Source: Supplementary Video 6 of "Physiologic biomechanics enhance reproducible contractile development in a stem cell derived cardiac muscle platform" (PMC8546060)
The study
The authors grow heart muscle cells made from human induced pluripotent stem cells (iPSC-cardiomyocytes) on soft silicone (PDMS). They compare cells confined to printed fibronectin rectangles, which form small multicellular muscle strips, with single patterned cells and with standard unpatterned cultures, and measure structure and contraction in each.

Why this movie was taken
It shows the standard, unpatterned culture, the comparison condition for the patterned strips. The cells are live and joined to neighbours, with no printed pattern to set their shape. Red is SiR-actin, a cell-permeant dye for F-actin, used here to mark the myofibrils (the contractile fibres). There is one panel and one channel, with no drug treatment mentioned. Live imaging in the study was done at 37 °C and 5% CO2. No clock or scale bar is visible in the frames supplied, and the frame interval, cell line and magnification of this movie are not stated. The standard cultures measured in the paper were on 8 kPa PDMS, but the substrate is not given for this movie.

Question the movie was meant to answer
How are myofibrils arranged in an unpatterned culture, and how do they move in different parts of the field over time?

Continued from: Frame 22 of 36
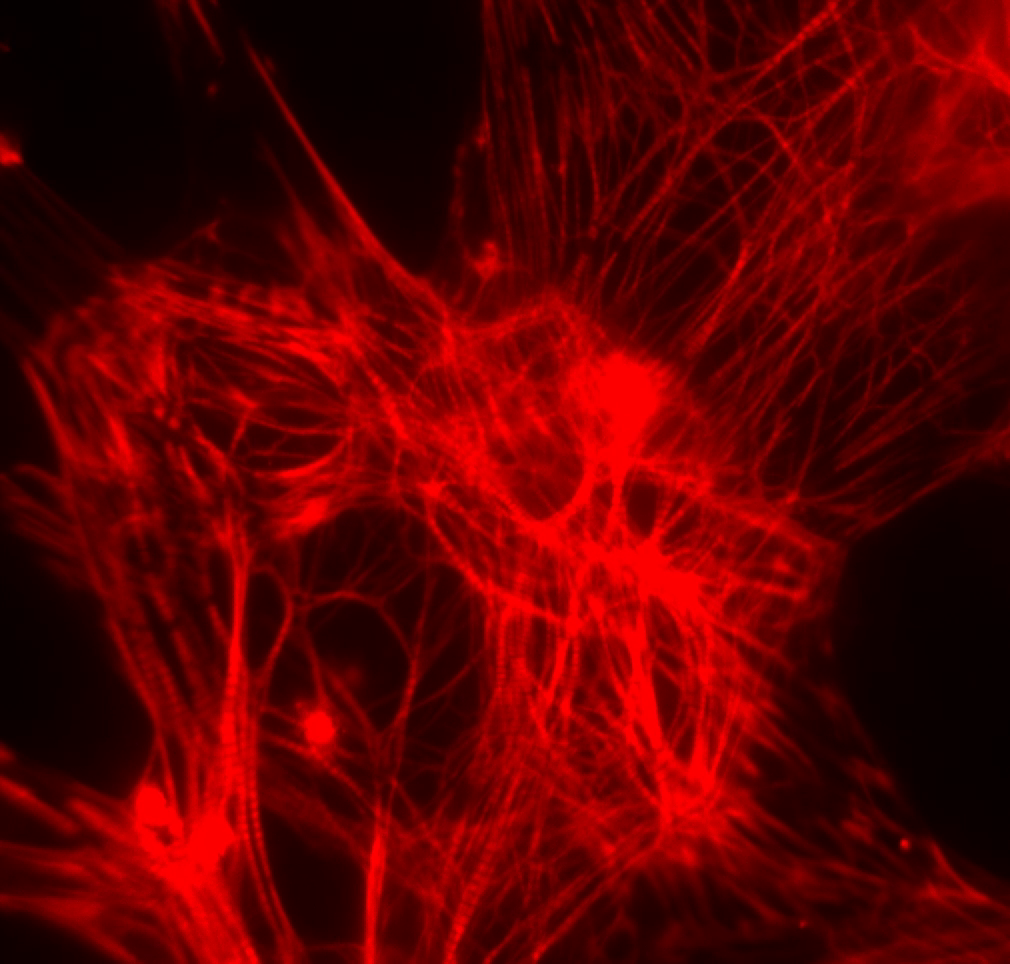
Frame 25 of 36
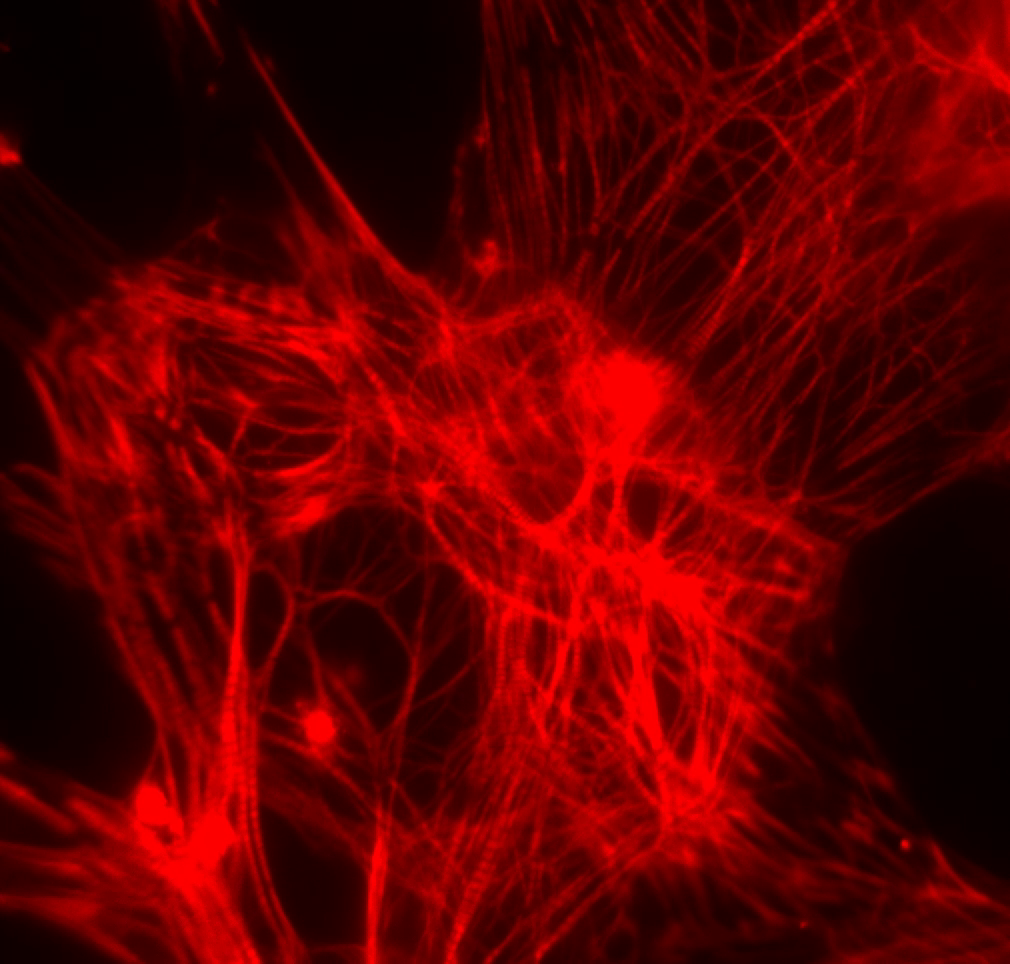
The sheet is now relaxing in every region. The opening beside the upper cluster recovers from about 8% to 3% shortening, the span from actin band to strand tip from 5% to 2%, and the curved strand from about 7% to 4%. As this central pull fades, the lower cluster's stretch falls from about 3% to 1%, the far-left bundles from 3.5% to about 1%, and the broad neighbour's long fibres toward their starting length.

The shortened and stretched regions return together. That is what elastic recoil through shared nodes and substrate adhesions should produce once calcium falls and myosin detaches, although calcium is not reported here. The rounded mass moves back toward its original position but keeps the fibrous texture on the side away from the neighbour, perhaps from a small lasting change in packing or focus. Cross-banding stays visible on the bundle from the left node to the core. The left node itself has not fully returned.

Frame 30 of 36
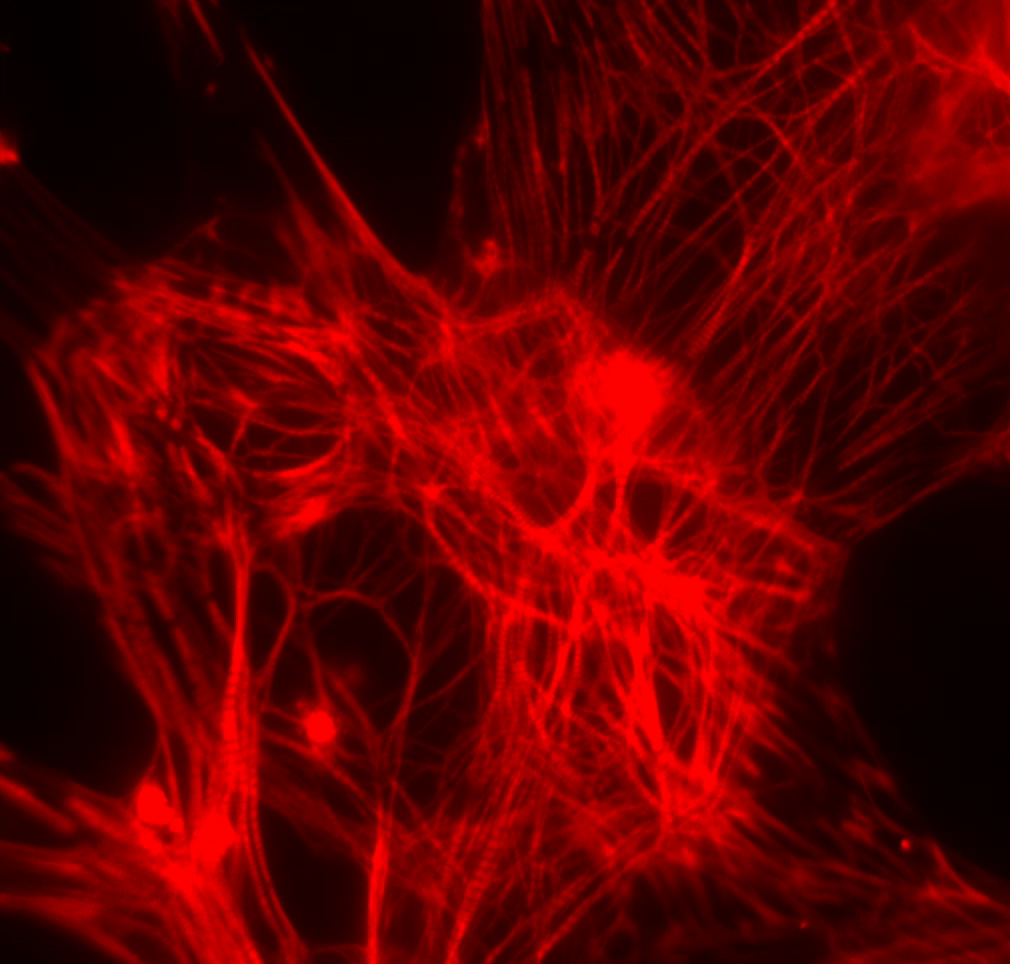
The sheet completes its relaxation. Motion fades through this interval, and by its end every region measured is within about 1% of the length it had at the start. The left node, dense core, opening and curved strand are almost back in place, and so are the broad neighbour's fibres. The rounded mass has returned too. The slow tail suggests residual tension decaying and the substrate recoiling, rather than a new stroke. The return also shows that the anchors held, since adhesions that had slipped would have left fibres in new positions.

The thick bundle along the actin-poor area, well to the left of the cluster, shows regular cross-bands that span its width. Its myofibrils are therefore probably bundled side by side with their sarcomeres roughly in register. This bundle shortened by about 3% along one axis earlier in the beat, with a similar fall in band spacing, whereas the core, with its many fibre directions, was pulled one way and then another.

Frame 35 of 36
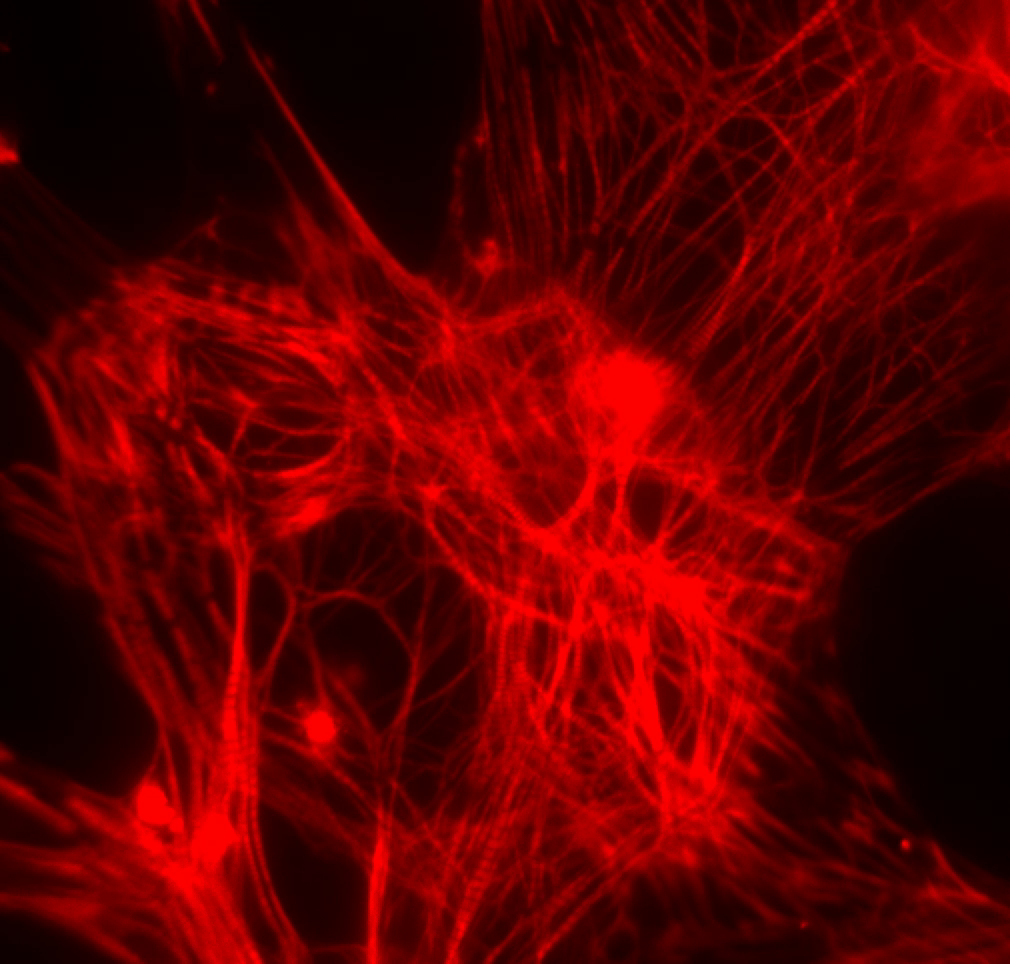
The sheet is at rest between contractions. The rounded mass, its supporting strands, the left node, the dense core and the broad neighbour's fibres hold position, and lengths across the sheet are within about 0.3% of those at the start. The same stillness before and after the beat identifies this as the resting state, with tension in the fibres balanced by their adhesions.

This return strengthens the reading of the earlier motion as one full contraction and relaxation, because drift, settling or slow remodelling would not bring every region back. The regions differed in when they shortened as well as by how much: the broad neighbour and lower cluster first, the left and bottom bundles next, the upper cluster last. Near-simultaneous onset in the first regions is compatible with electrical coupling, and the opposing stretch shows mechanical coupling. Neither voltage nor calcium is recorded, so electrical spread remains an inference.

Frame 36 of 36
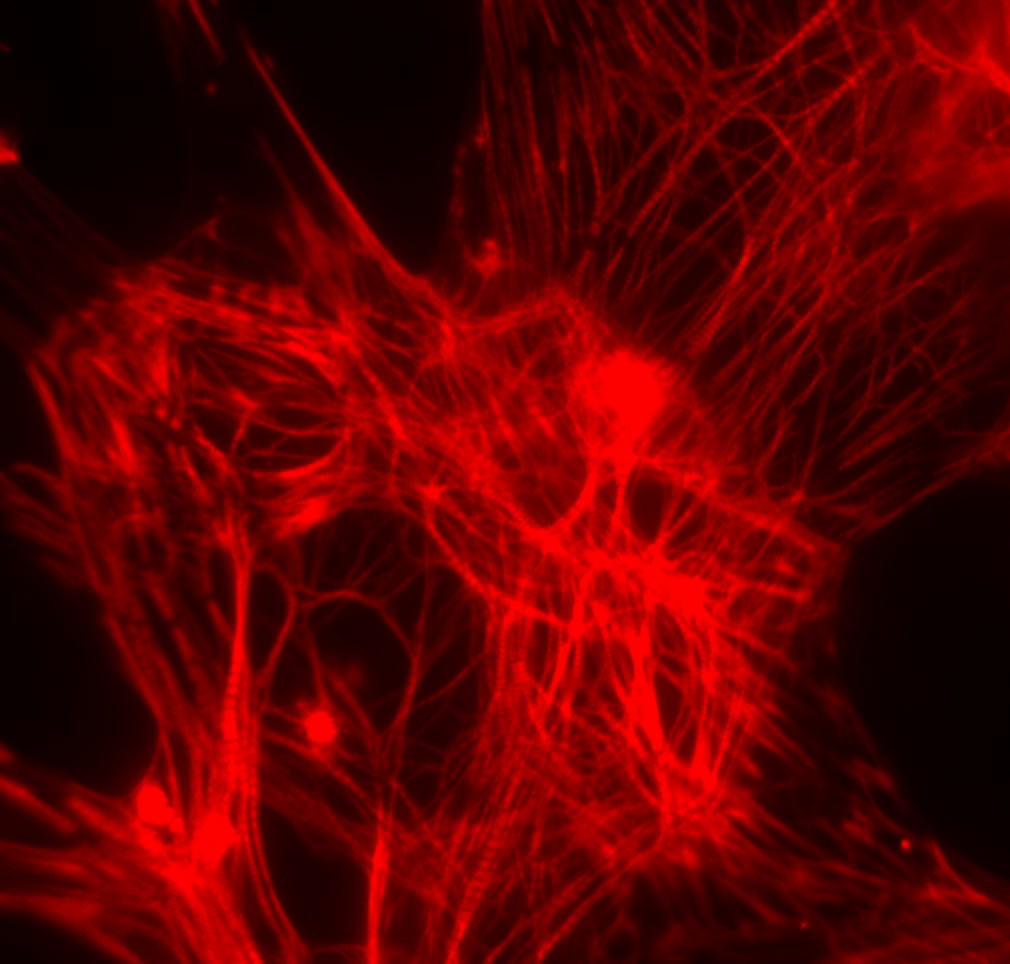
The sheet ends the movie at rest. Between these last two frames the myofibrils keep their arrangement: the left node, its curved fibre, the dense core, the thin branching strands and the broad neighbour's network all hold their spacing. No second beat has begun, so the beat rate cannot be measured.

The stillness leaves fine cross-banding readable on the short parallel fibres beneath the curved fibre, which shortened by about 10% early in the beat. Faint beading also appears on one strand joining the rounded mass to the core, so that support is probably partly myofibrillar and could pull on the mass rather than simply tether it. Sarcomeres in this unpatterned culture assemble along several local axes, even within one cluster. During the beat these axes did not act as one muscle: shortening in some fibres was partly spent on stretching others through the shared nodes.

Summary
The sheet makes one full beat. It is still until frame 2, contracts abruptly, relaxes from about frame 20, and by frame 30 every measured region is within about 1% of its starting length. At the end it is at rest.

The beat has two phases. First the broad neighbour and the lower cluster shorten, by 2–4% and about 4.5%, with a 10% stroke in the short banded fibres beneath the curved fibre. The upper cluster between them is stretched by nearly 6%. Then the roles reverse. The upper cluster shortens to 6–8% below its starting length by frame 20, while the broad neighbour's long fibres are stretched by about 4% and the lower cluster and far-left bundles by about 3%. Opposite movements, and the return everywhere, exclude stage drift, settling or focus as the main cause. The frame interval is unknown, so I cannot give times in seconds.

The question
The movie answers both parts. Myofibrils are aligned only locally: parallel banded bundles at the left and below the cluster, a multidirectional core, and a criss-crossed network in the broad neighbour. They do not move alike. Regions differ in direction, size and timing of shortening, and some fibres are stretched by contracting neighbours. In the authors' movie of a patterned strip, by contrast, the two ends move in opposite directions along one axis while the middle moves little. Sarcomere shortening can be seen where banding is clear: band spacing falls by about 4–5% in the bundle below the cluster and in the wide left bundle. Mechanical coupling is shown by the stretch. Electrical coupling is only inferred from the near-simultaneous onset, and one beat gives no beat rate.

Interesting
1. The upper cluster is stretched first and contracts last. Late activation, slower force development or simply being overpowered at first could each explain this. I am confident of the order and unsure of the cause. Calcium imaging with displacement tracking would separate them. A similar tug-of-war is known between sarcomeres within single iPSC-cardiomyocytes (PMC13574337); here it appears between whole regions.

2. The broad neighbour ends its contraction by being pulled past its starting length. Such stretch on a relaxing cell might alter its calcium handling or myofibril growth. I am confident of the stretch, but its effect is a guess. Blocking contraction in the cluster alone should abolish it.

3. The rounded mass swings toward the neighbour and then away, tracking whichever side pulls harder, and returns. Its F-actin becomes denser as the centre shortens and looser on release. Crowding is likely, but tilting or focus could contribute. Fast z-stacks would test this.

